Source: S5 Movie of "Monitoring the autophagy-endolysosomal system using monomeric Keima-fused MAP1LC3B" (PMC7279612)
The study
The authors made transgenic mice expressing mKeima-LC3B, an autophagy marker protein fused to a pH-sensitive fluorescent protein, and tested it as a reporter of the autophagy-endolysosomal system in mice and in cultured mouse embryonic fibroblasts (MEFs).

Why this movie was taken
Acidic vesicles were stained with LysoTracker blue for comparison with the mKeima-LC3B signal. According to the caption, these are living mKeima-LC3B MEFs and the LysoTracker channel (blue, excited at 405 nm) is shown. The frames also contain very faint red and green specks, which the caption does not explain, so it is unsure whether other channels are overlaid. Single panel, single confocal plane, one frame about every 2.5 s for about 3 min 49 s (clock at top left). Cells were kept in nutrient-rich medium (DMEM) for 1 min, then medium was switched between starvation medium (EBSS) and DMEM every 80 s, nominally EBSS from about 60 s, DMEM from about 140 s and EBSS from about 220 s. The switches are not marked in the frames supplied. Scale bar 10 µm.

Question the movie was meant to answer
Does the LysoTracker signal change in brightness or distribution as the medium is switched, and if so, when and where?

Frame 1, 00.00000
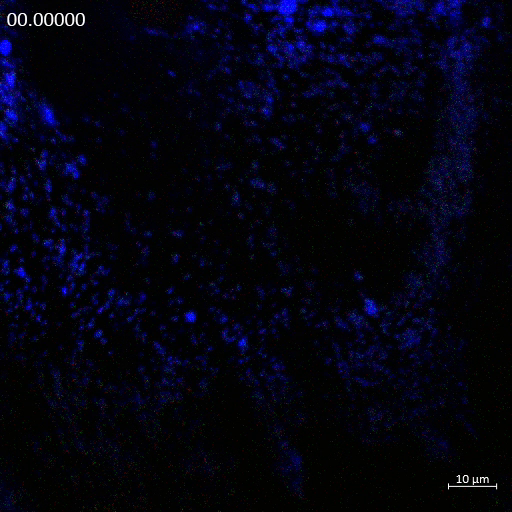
These mouse embryonic fibroblasts carry a large population of acidic compartments, mainly lysosomes and late endosomes. The V-ATPase pumps protons into them, and LysoTracker, a weak base, becomes protonated and trapped inside. Its brightness therefore reflects acidity, but also vesicle volume, dye supply and bleaching, so it is not a direct pH readout.

Autophagosomes bearing LC3B fuse with these compartments, whose hydrolases recycle the cargo. In other cells, amino acid loss silences mTORC1 at the lysosome, induces autophagy and can increase V-ATPase assembly, while lysosomes gather near the nucleus. Most of these responses take minutes to hours, so switching medium every 80 s asks whether acidic vesicles respond much faster.

At this point the cells are in nutrient-rich DMEM, and their acidic pool is already well established: hundreds of separate puncta, most about 1 µm or less, hold dye throughout the cytoplasm. A few brighter bodies of 2–3 µm are probably larger lysosomes or unresolved clusters. Vesicles are dense in some regions and sparse in others, and rounded areas nearly free of puncta may be nuclei, though cell borders are not marked. The diffuse strip along one side may be cytoplasm or vesicles out of focus. This is the fed baseline; one frame cannot show motion.

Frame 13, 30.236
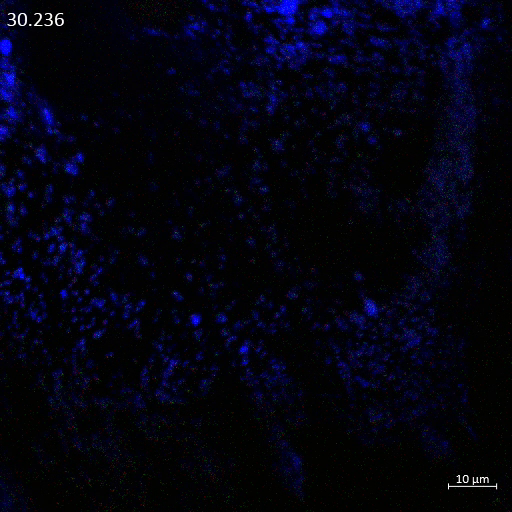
While still fed in DMEM, the fibroblasts keep their acidic pool steady overall as individual vesicles shift position. LysoTracker shows no clear overall gain or loss, so proton pumping and dye retention seem near balance, with little obvious bleaching over 30 s.

The small vesicles in the crowded region rearrange among their neighbours, but the region neither spreads nor condenses. Two bright bodies bordering the sparser cytoplasm each creep about 1 µm, while the large clusters and the diffuse strip hardly move. This difference argues against stage drift. In other cells, lysosomes alternate between confined jiggling and runs along microtubules driven by dynein or kinesin at up to about 1 µm/s. The small net shifts here fit mostly confined motion, probably tethering and crowding with brief motor pulls, though short runs could be missed. Puncta that appear or fade may simply cross the focal plane. Any starvation response must exceed this fed-state movement.

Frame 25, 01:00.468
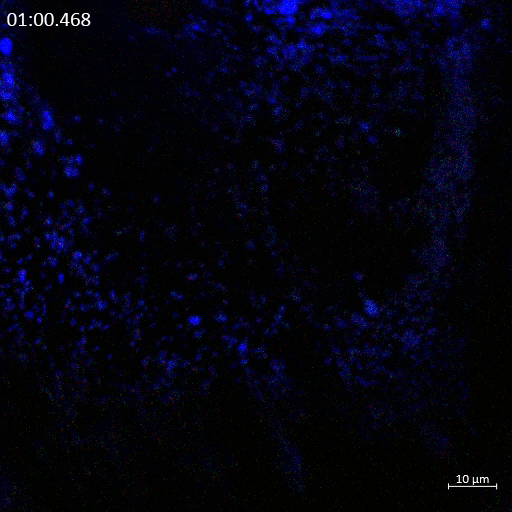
The fibroblasts finish their fed period with the acidic pool still in place. Lysosomes and late endosomes keep retaining LysoTracker, declining only about 4% over the fed minute, and no synchronous brightening, loss of puncta or collapse toward a nucleus appears. Small vesicles in the crowded cytoplasm keep changing neighbours within the same territory. One larger body at its edge creeps about 1 µm, mostly in the second half of the interval, while a nearby pair and the big clusters barely move. This supports local, confined motion, probably from tethering and brief motor pulls.

The exception comes at the very end. In the part of the last scan recorded last, the narrow extension, the dim cytoplasm beside it and the lowest small vesicles all lose about a third of their signal, while vesicles recorded earlier in that scan are unchanged. The preceding scan showed no such loss, so it happened within about 2.5 s and is too abrupt for bleaching or slow dye leakage. It is probably a focus or optical disturbance as medium handling begins, so it is not evidence of deacidification.

The clock has only just reached the nominal switch to EBSS, so this frame mainly closes the baseline; any starvation response must be judged from what follows.

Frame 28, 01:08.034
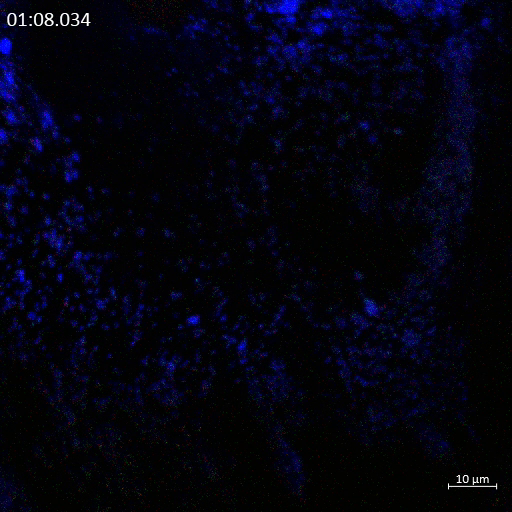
The fibroblasts' acidic vesicles come through the nominal switch to EBSS with their dye and arrangement largely intact, although LysoTracker signal drops out for roughly 2 s in between. The loss and return cut straight across all the cells along the scan lines, so they most likely record a brief loss of focus or of optical contact during medium exchange. Just beforehand, vesicles over the scanned part of the field shift together by about 1 µm and look brighter, then return, which also fits mechanical disturbance. Real deacidification should release dye gradually and vary among vesicles, and reloading would not be so abrupt.

By 1:08 the large bodies and crowded small vesicles are back in place with only local rearrangements like those in the fed state. The narrow extension has returned too. Vesicles everywhere are about 7% dimmer than just before the dropout, too small and even a change to tell dye loss from slightly poorer focus. Starvation has produced no clear acidic-pool response yet; mTORC1 signalling could already be changing unseen, and it is not marked whether EBSS has replaced the DMEM.

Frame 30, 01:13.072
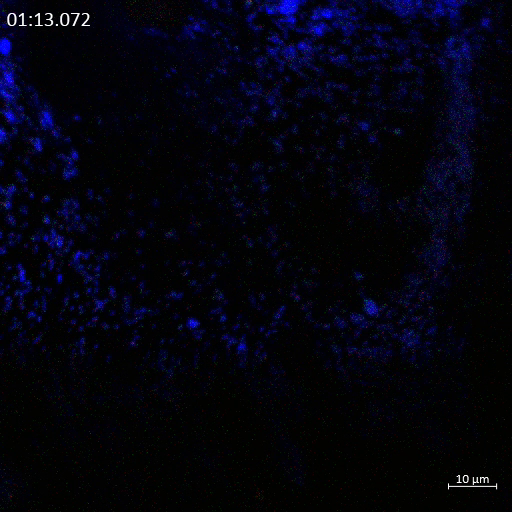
The fibroblasts' acidic vesicles show no clear response to the nominal EBSS switch for most of this interval: vesicles keep their dye and jostle within their usual territories. One bright body creeps just under 1 µm while its bright neighbour stays put, so this is local motion like that seen in the fed state.

The LysoTracker signal then drops across the later-scanned third of the last frame, taking the small vesicles there and nearly all of the narrow extension, where only a trace remains. It fades over a few scan lines along a boundary spanning all the cells, while vesicles scanned just before look normal. Because lines are recorded in sequence, this is a sudden change in time, not a regional one. Dye escape from many separate lumens in a fraction of a second is unlikely; another focus or optical disturbance during medium handling is more probable. A rapid genuine loss would have to persist in the next scan, including in the vesicles still bright here.

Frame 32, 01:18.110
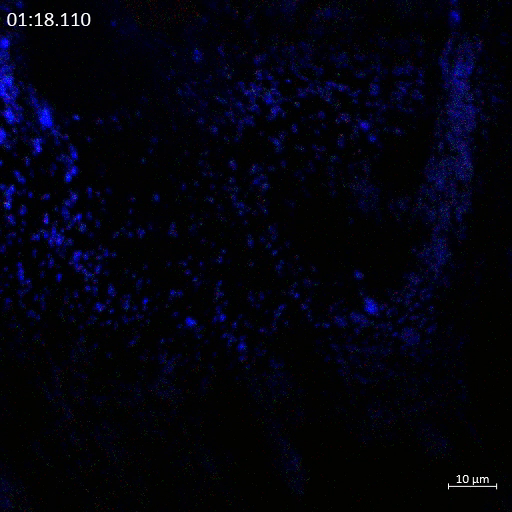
The fibroblasts' lysosomes and late endosomes kept most of their acid through a second dropout, about 10 s after the first: vesicles that nearly vanished reappear by 1:18 in the same arrangement. At 1:15 the vesicles still visible in the crowded region look displaced together by roughly 1.5–2.5 µm, which fits mechanical movement of the sample or a focus shift, probably during medium handling, better than dye escape and reloading. Two disturbances this far apart would suit removal of the old medium followed by refilling, but that is a guess.

The return is uneven. LysoTracker in the central cytoplasm, the diffuse strip and the bright bodies bordering one side is now about 25–50% stronger than at 1:13, while the lower small vesicles have only about half their earlier signal. The clusters scanned first are still missing, and a bright body near the end of the strip, faintly seen at 1:15, appears. Gain beside loss suggests the plane has tilted through cells of uneven height. Extra dye uptake could add to the gain, so a first acidic-pool response cannot be excluded about 18 s into nominal EBSS.

Elsewhere the bright body creeps under 1 µm beside steady neighbours, as in the fed state.

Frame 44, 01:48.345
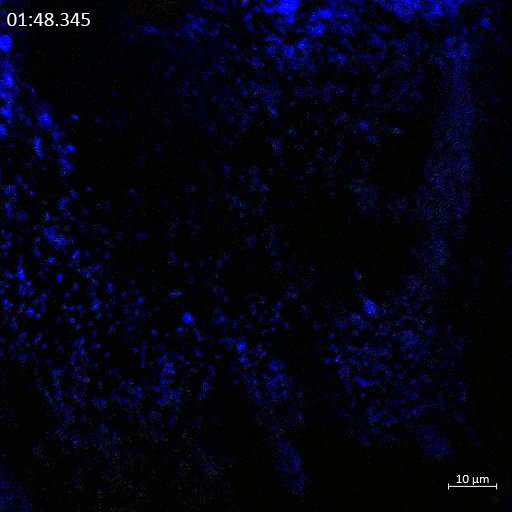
The fibroblasts' acidic vesicles become brighter as a population during nominal starvation. By 1:20–1:28 total LysoTracker signal is about 16% above the late fed level, although unevenly: the upper cytoplasm and diffuse strip gain nearly half, while the lower small vesicles stay well below their fed brightness. The large clusters missing at 1:18 are back by 1:20, too soon for new ones to form and consistent with restored focus.

Between 1:28 and 1:33 the lower vesicles and the base of the narrow extension become clear while the upper and central vesicles weaken. Gain in one region with loss in another, and no stream of vesicles between them, fits a small tilt or settling of the focal plane. Bright bodies shift less than about 1 µm, so mass lysosome transport is unlikely.

Once this settles, through 1:48, every territory is brighter than when fed: about 7–9% in the upper and central cytoplasm, the strip and the crowded region, and about a third in the lower vesicles. Total signal is about 13% above the late fed level and over 20% above 1:08–1:10. A tilt should trade one region against another, so part of this gain probably reflects more dye held in the vesicles, through a steeper pH gradient or larger volume. In another recording from this study, of different cells on the same schedule, LysoTracker also rises as neutral mKeima signal falls, which focus alone would not do. Brighter LysoTracker is still not a pH measurement.

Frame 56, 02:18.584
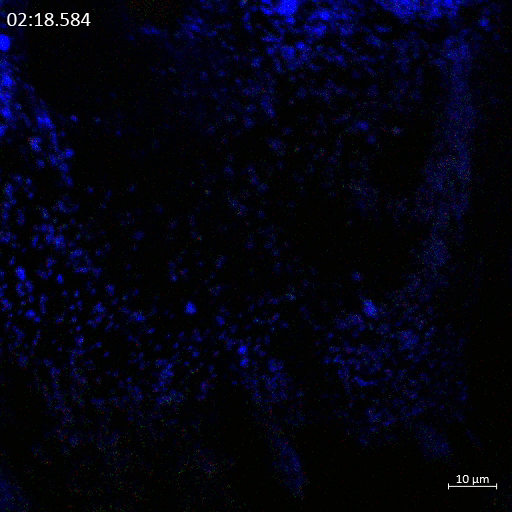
The fibroblasts' acidic pool stays somewhat brighter than when fed through the last 30 s of nominal starvation, but the gain slowly shrinks. Total LysoTracker signal falls by about 4%, ending roughly 7% above the late fed level. Upper and central vesicles are nearly steady, close to their fed brightness, while the lower ones lose about 11% yet remain clearly brighter than when fed. Bleaching, a slowly settling focus or partial relaxation of the dye gain could each explain the decline. Vesicles keep to the same territories, with no gathering toward a presumed nucleus.

Motion remains individual. The bright body at the border of the sparse cytoplasm travels about 2 µm, mostly after 2:03, while bright bodies nearby move well under 1 µm. That is its longest net shift yet, probably from brief microtubule-motor pulls after loosening of a local tether, but one vesicle cannot establish a starvation effect.

Nearly 80 s of nominal EBSS has thus gone with a modest rise in LysoTracker and no redistribution of vesicles. The rise came within seconds, whereas starvation-driven lysosomal acidification through mTORC1 and V-ATPase assembly has been measured over tens of minutes in other work [PMC9385660]. A change of ions, pH or temperature with the new medium is therefore a likelier trigger than amino acid sensing.

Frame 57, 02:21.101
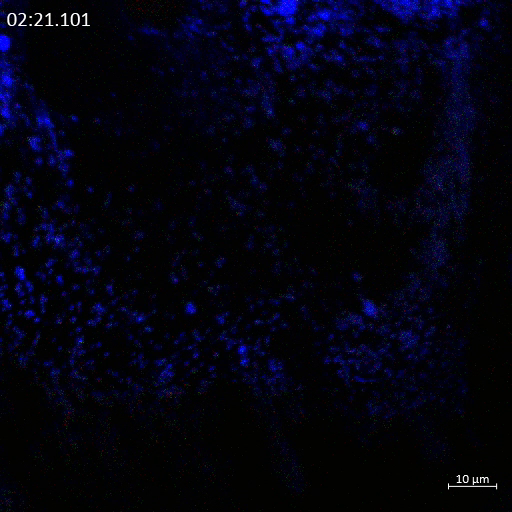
The fibroblasts' acidic vesicles hold their dye and positions through most of this scan, then LysoTracker signal falls in the part recorded last, close to the nominal return to DMEM at about 140 s. Bright bodies bordering the sparse cytoplasm stay put, and small vesicles move only slightly. Below them, the lower fringes of both vesicle-rich regions fade, and the narrow extension and the dim patches beside it keep only a trace.

The loss crosses separate regions at a similar scan height, as it did near 1:13, so it is more likely a sudden change in time than a response by one cell. The faint specks of unexplained origin also thin out there, which suits a general loss of collected light, probably from focus or optical disturbance during medium exchange. Simultaneous proton or dye leakage from so many lumens is less likely, though not excluded until signal returns. Refeeding has produced no identifiable acidic-pool response yet.

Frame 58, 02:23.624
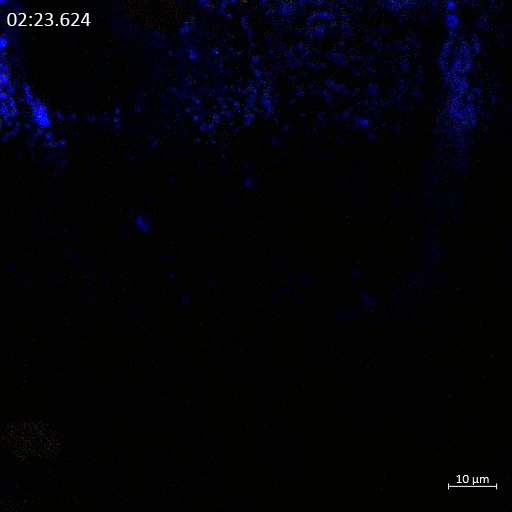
The fibroblasts' acidic vesicles drop out of view across most of the field just after the nominal return to DMEM, but the pattern points to movement of the imaged plane rather than loss of acid. Early in the scan, the large clusters have nearly vanished, while small vesicles in the cytoplasm below them and in the upper diffuse strip are sharper than before. Lysosomes would not empty and fill side by side within 2.5 s; a new plane through vesicles at other heights explains both. It also supports the idea that the strip contains out-of-focus vesicles.

Further into the scan LysoTracker fades across all the cells. Two bright bodies leave faint remnants, displaced the same way by nearly 2 µm, which fits mechanical disturbance during medium exchange. A crescent-shaped body appears alone, perhaps a large lysosome cut off-centre or distorted by motion. An oval patch of the unexplained specks, nearly free of LysoTracker, also emerges; its identity is unknown. No refeeding response can be judged until focus returns.

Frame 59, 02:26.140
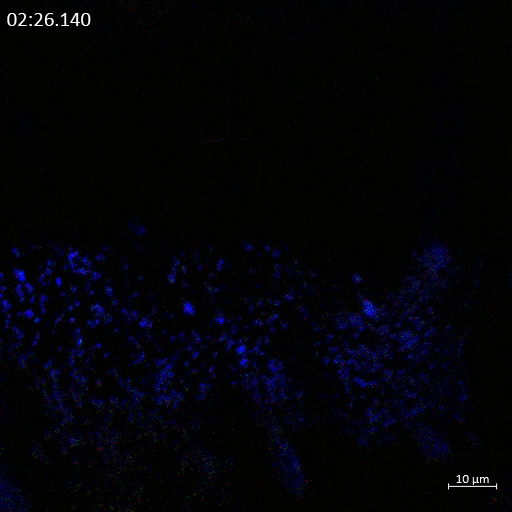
The fibroblasts' lysosomes and late endosomes evidently kept their acid through the dropout. Partway down this scan, LysoTracker signal returns within a few scan lines across all the cells, and the crowded small vesicles reappear as separate puncta at essentially their former brightness. V-ATPases would have to refill hundreds of lumens in well under a second, so regained focus or optical contact is far more likely.

Two bright bodies that had left displaced remnants now lie about 2 µm away, back close to their earlier positions, which fits mechanical rebound rather than motor-driven transport. The narrow extension and the dim patches near it also return.

The crescent-shaped body persists faintly while its surroundings are dark, about 1.5 µm from its last position and shifted broadly the same way as the two rebounding bodies. It is probably a real structure carried with the cells at another height, rather than a brief motion artefact. The large clusters and upper strip, scanned before the recovery, cannot yet be judged. The recovered region shows no clear refeeding response a few seconds after the nominal switch.

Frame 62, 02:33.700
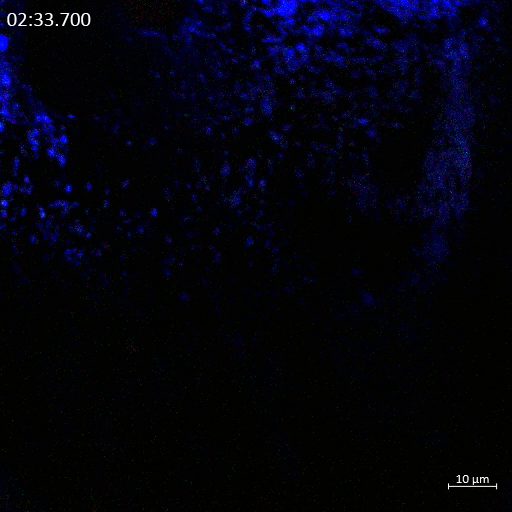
The fibroblasts keep their acidic pool through the exchange: by 2:28 the large lysosomal clusters and the diffuse strip are back, and through 2:31 the vesicles hold similar LysoTracker signal in the same territories. The crescent-shaped body no longer stands out in the restored plane, which supports its lying at another height. The first seconds of nominal refeeding bring no visible acidification, dye release or dispersal.

At 2:33 the upper clusters hold, but signal fades progressively down the scan until the crowded lower vesicles and narrow extension are essentially gone. Before the loss, some vesicles in the sparse cytoplasm look sharper, and two bright bodies far apart leave faint remnants, both shifted about 2 µm the same way. Motors would not move them in step, so the sample or focus probably moved again. A similar loss came near 1:13, about as long after the nominal EBSS switch. Its recurrence with the opposite nutrient change points to medium handling rather than nutrient sensing.

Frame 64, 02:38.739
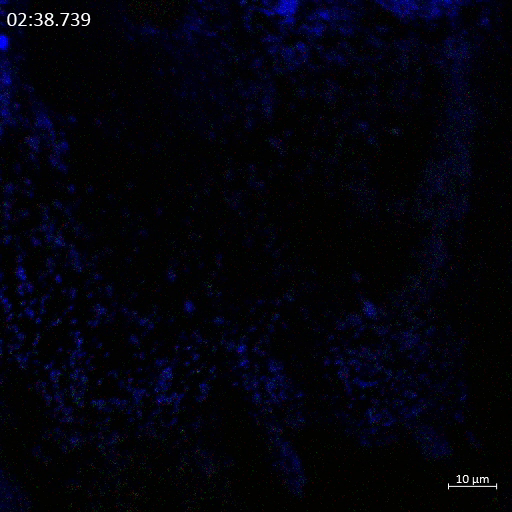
The fibroblasts' acidic vesicles return from the second refeeding disturbance with much less LysoTracker in most territories. The clusters nearly disappear at the start of the 2:36 scan while small vesicles beneath them sharpen, so the focal plane is still moving. The crowded lower vesicles and narrow extension that had vanished are back as separate structures, and the two displaced bright bodies have returned by about 2 µm. Hundreds of lumens would not lose and regain protons within a few seconds, nor would motors move distant vesicles in step, so the dropout itself is mechanical.

The recovery is not complete, however. Partway through the 2:36 scan the signal falls, and at 2:38 the large clusters, upper and central cytoplasm, crowded region and strip hold only about 55–65% of their 2:31 signal. The lowest vesicles are instead about a third brighter than at 2:31. Total signal is down by about 30%.

Part of this must be optical, because regions change in opposite directions and the dimmed vesicles also look blurred. A shifted plane need not account for all of so large a net loss, and vesicles releasing dye as DMEM replaces EBSS would add to it. About 19 s into nominal refeeding, a response of the acidic pool has become possible but is not yet separable from focus.

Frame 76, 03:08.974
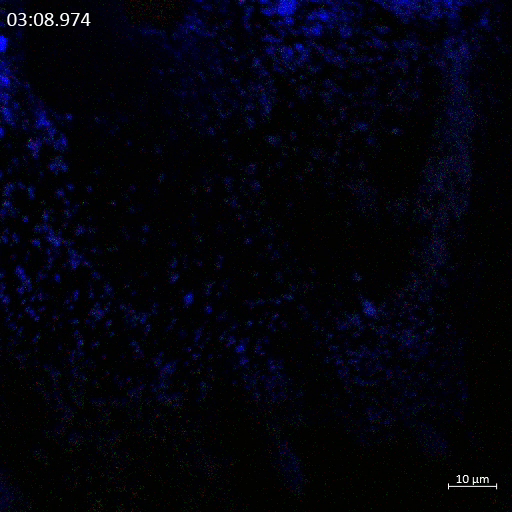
The fibroblasts' acidic pool settles at a clearly lower LysoTracker level in nominal DMEM. By 2:43–2:48 the upper clusters, upper and central cytoplasm and strip regain part of their signal, to about three quarters of the fed level, and then plateau well below their brightness at 2:31. Over the same time the lower vesicles, still bright at 2:38, fade until they too hold about 70% of the fed level.

This crossing of regions is probably the focal plane tilting or settling back through cells of uneven height. What remains afterwards is shared by every territory: vesicles that can be matched with 2:31 are about a third dimmer by 3:08, and almost none are brighter. A tilt should leave some gaining, and the slow bleaching of the fed minute, about 4%, is too small. Vesicles have therefore probably lost dye after the DMEM exchange, through a weaker pH gradient or smaller volume, although a general defocus could contribute. The direction is opposite to the rise in EBSS. The loss took seconds, whereas in other work starved lysosomes return to resting pH within about 30 min of amino acid restimulation [PMC9385660], so ions, pH or temperature of the medium are likelier causes than nutrient sensing.

No lysosomes stream between regions or disperse outward. The bright body bordering the sparse cytoplasm moves about 1.5 µm, mostly after 2:53, while other bright bodies barely shift. It made a similar excursion late in starvation, so its motion is probably motor-driven without tracking nutrient state.

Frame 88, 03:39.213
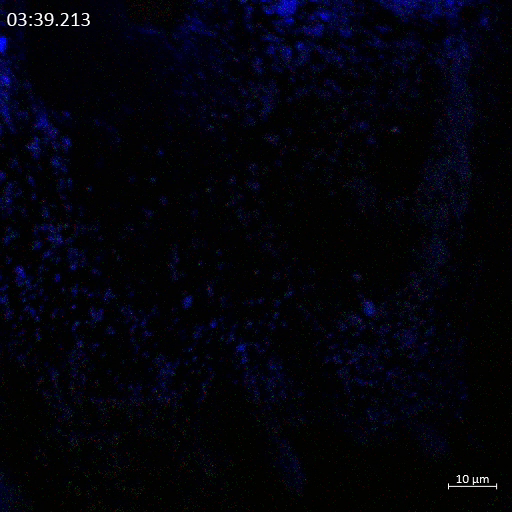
The fibroblasts reach the end of nominal refeeding with their acidic pool still dimmer than when first fed and fading slowly. Over these last 30 s total LysoTracker falls by about 9%, mainly in the upper and central vesicles and the strip, while the lower vesicles, which had been fading, now hold steady. Vesicles present throughout lose about 10%. Bleaching, slow focus drift or continuing dye loss could each do this. No vesicle population brightens and none disperses outward, so nothing reverses the drop that followed the DMEM exchange.

Movement stays local. The bright body bordering the sparse cytoplasm now shifts under 1 µm, while a small vesicle beside it apparently travels about 3 µm, more than half of it in the first 5 s. Such a start-stop path by one vesicle is probably a brief motor-driven run followed by renewed tethering.

The large clusters and crowded vesicles keep their arrangement. The nominal EBSS switch is only now due, so this closes the refed period and shows no second starvation response.

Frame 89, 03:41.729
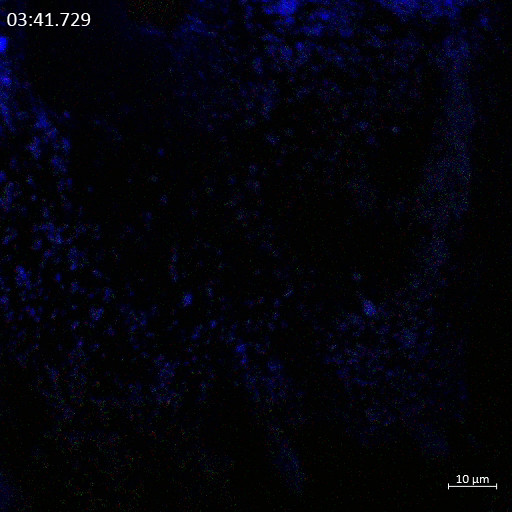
The fibroblasts' acidic pool does not visibly change as the clock passes the second nominal EBSS switch at about 220 s. Lysosomes and late endosomes hold similar LysoTracker signal in the same territories, from the large clusters to the crowded small vesicles and the narrow extension. The bright body bordering the sparse cytoplasm shifts only about half a micrometre, and its neighbours jostle by similar or smaller amounts, as they did when fed.

No shared displacement or signal dropout accompanies this scan, unlike those near the earlier switches, so the new medium may not have reached the cells yet. The frame is therefore best read as the end of the refed state. At most 2 s of nominal starvation is also probably too short for mTORC1 signalling to alter V-ATPase activity or vesicle transport measurably, so this stability cannot rule out a later response.

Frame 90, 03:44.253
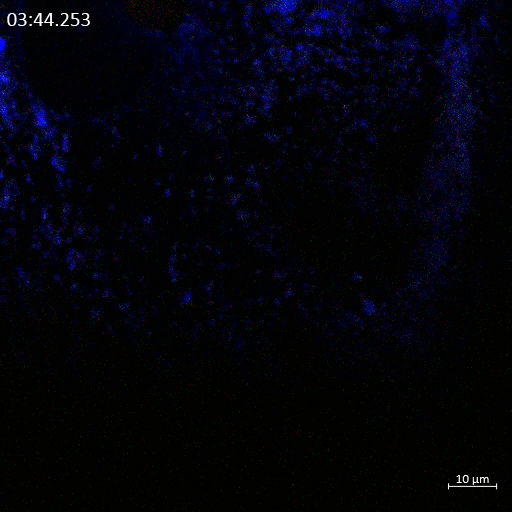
The fibroblasts' acidic vesicles are probably meeting the second EBSS exchange now, about 4 s after its nominal time, as a mechanical or optical disturbance rather than a nutrient signal. Early in the scan, many small vesicles in the upper and central cytoplasm and the diffuse strip look brighter or crisper, while part of the large clusters above them weakens. Faster proton pumping would not readily explain gain and loss side by side; a shifted plane through vesicles at different heights would.

LysoTracker then fades across all the cells within roughly half a second of scanning, taking the lower crowded vesicles and the narrow extension. The two bright bodies recorded near the start of the fade move well under 1 µm, so motor transport cannot account for the loss.

Similar dropouts followed both earlier switches and reversed, making sudden dye escape unlikely here, although recovery has yet to be seen. No starvation response can be separated from this disturbance.

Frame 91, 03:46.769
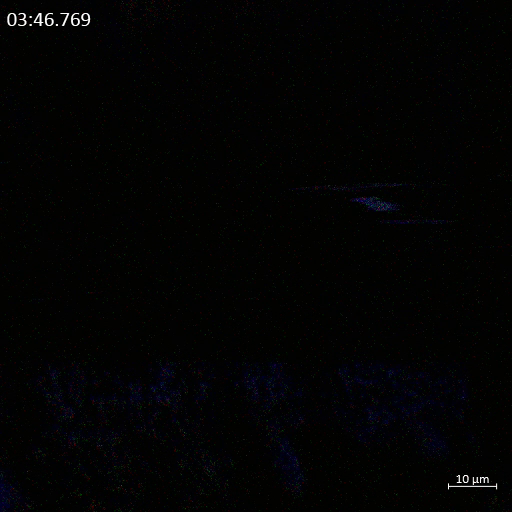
The fibroblasts' acidic vesicles almost disappear from view about 7 s into the second nominal EBSS period, most likely because the exchange has moved the imaged plane away from them or broken optical contact. The dropout now covers the upper clusters, diffuse strip and most crowded vesicles, leaving only traces.

Late in this scan, LysoTracker signal returns along a boundary shared by separate cell regions, in territory that had gone dark at 3:44. These lower vesicles are always dim, but they come back at roughly 70–95% of their 3:41 signal, and the narrow extension lies where it did before. Lysosomes in separate regions would not re-acidify in step within a few scan lines, so return of focus or optical contact fits better.

A body roughly 9 µm long, flanked by streaks along the scan lines, also appears midway. Its size and multichannel signal suggest drifting debris or a bubble rather than a lysosome. The vesicles scanned earlier cannot be judged yet, and no starvation response can be read here.

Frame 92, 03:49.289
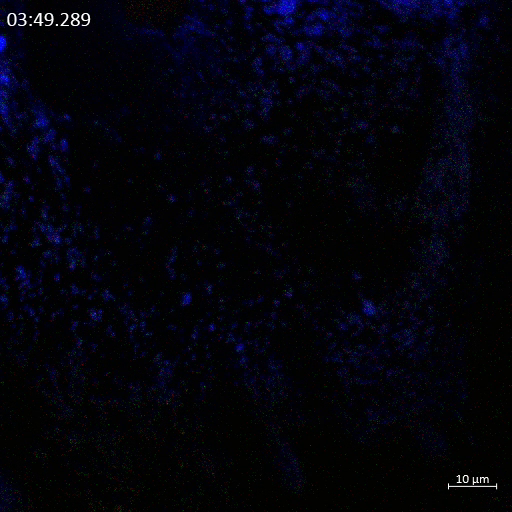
The fibroblasts' lysosomes and late endosomes kept their acid through the second EBSS exchange. By 3:49, about 9 s after the nominal switch, LysoTracker again fills the large clusters, the diffuse strip and hundreds of separate small vesicles at nearly the 3:41 level, with the two bright bodies back in their usual territories. Such an ordered return within one 2.5 s frame suits regained focus or optical contact, because emptied lumens would have to re-acidify and reload dye together.

The 9 µm body has gone, as passing debris or a bubble would. The lowest vesicles and the extension remain about a quarter dimmer than at 3:41, so focus may not be fully restored; a small local dye loss there cannot be excluded.

Levels this close to 3:41 show no second starvation rise so far. In both earlier exchanges the vesicles also returned almost unchanged from a first dropout, and their level changed only after a second one about 10 s later. The EBSS may therefore not yet have been added, and the movie stops too early to test whether the rise repeats.

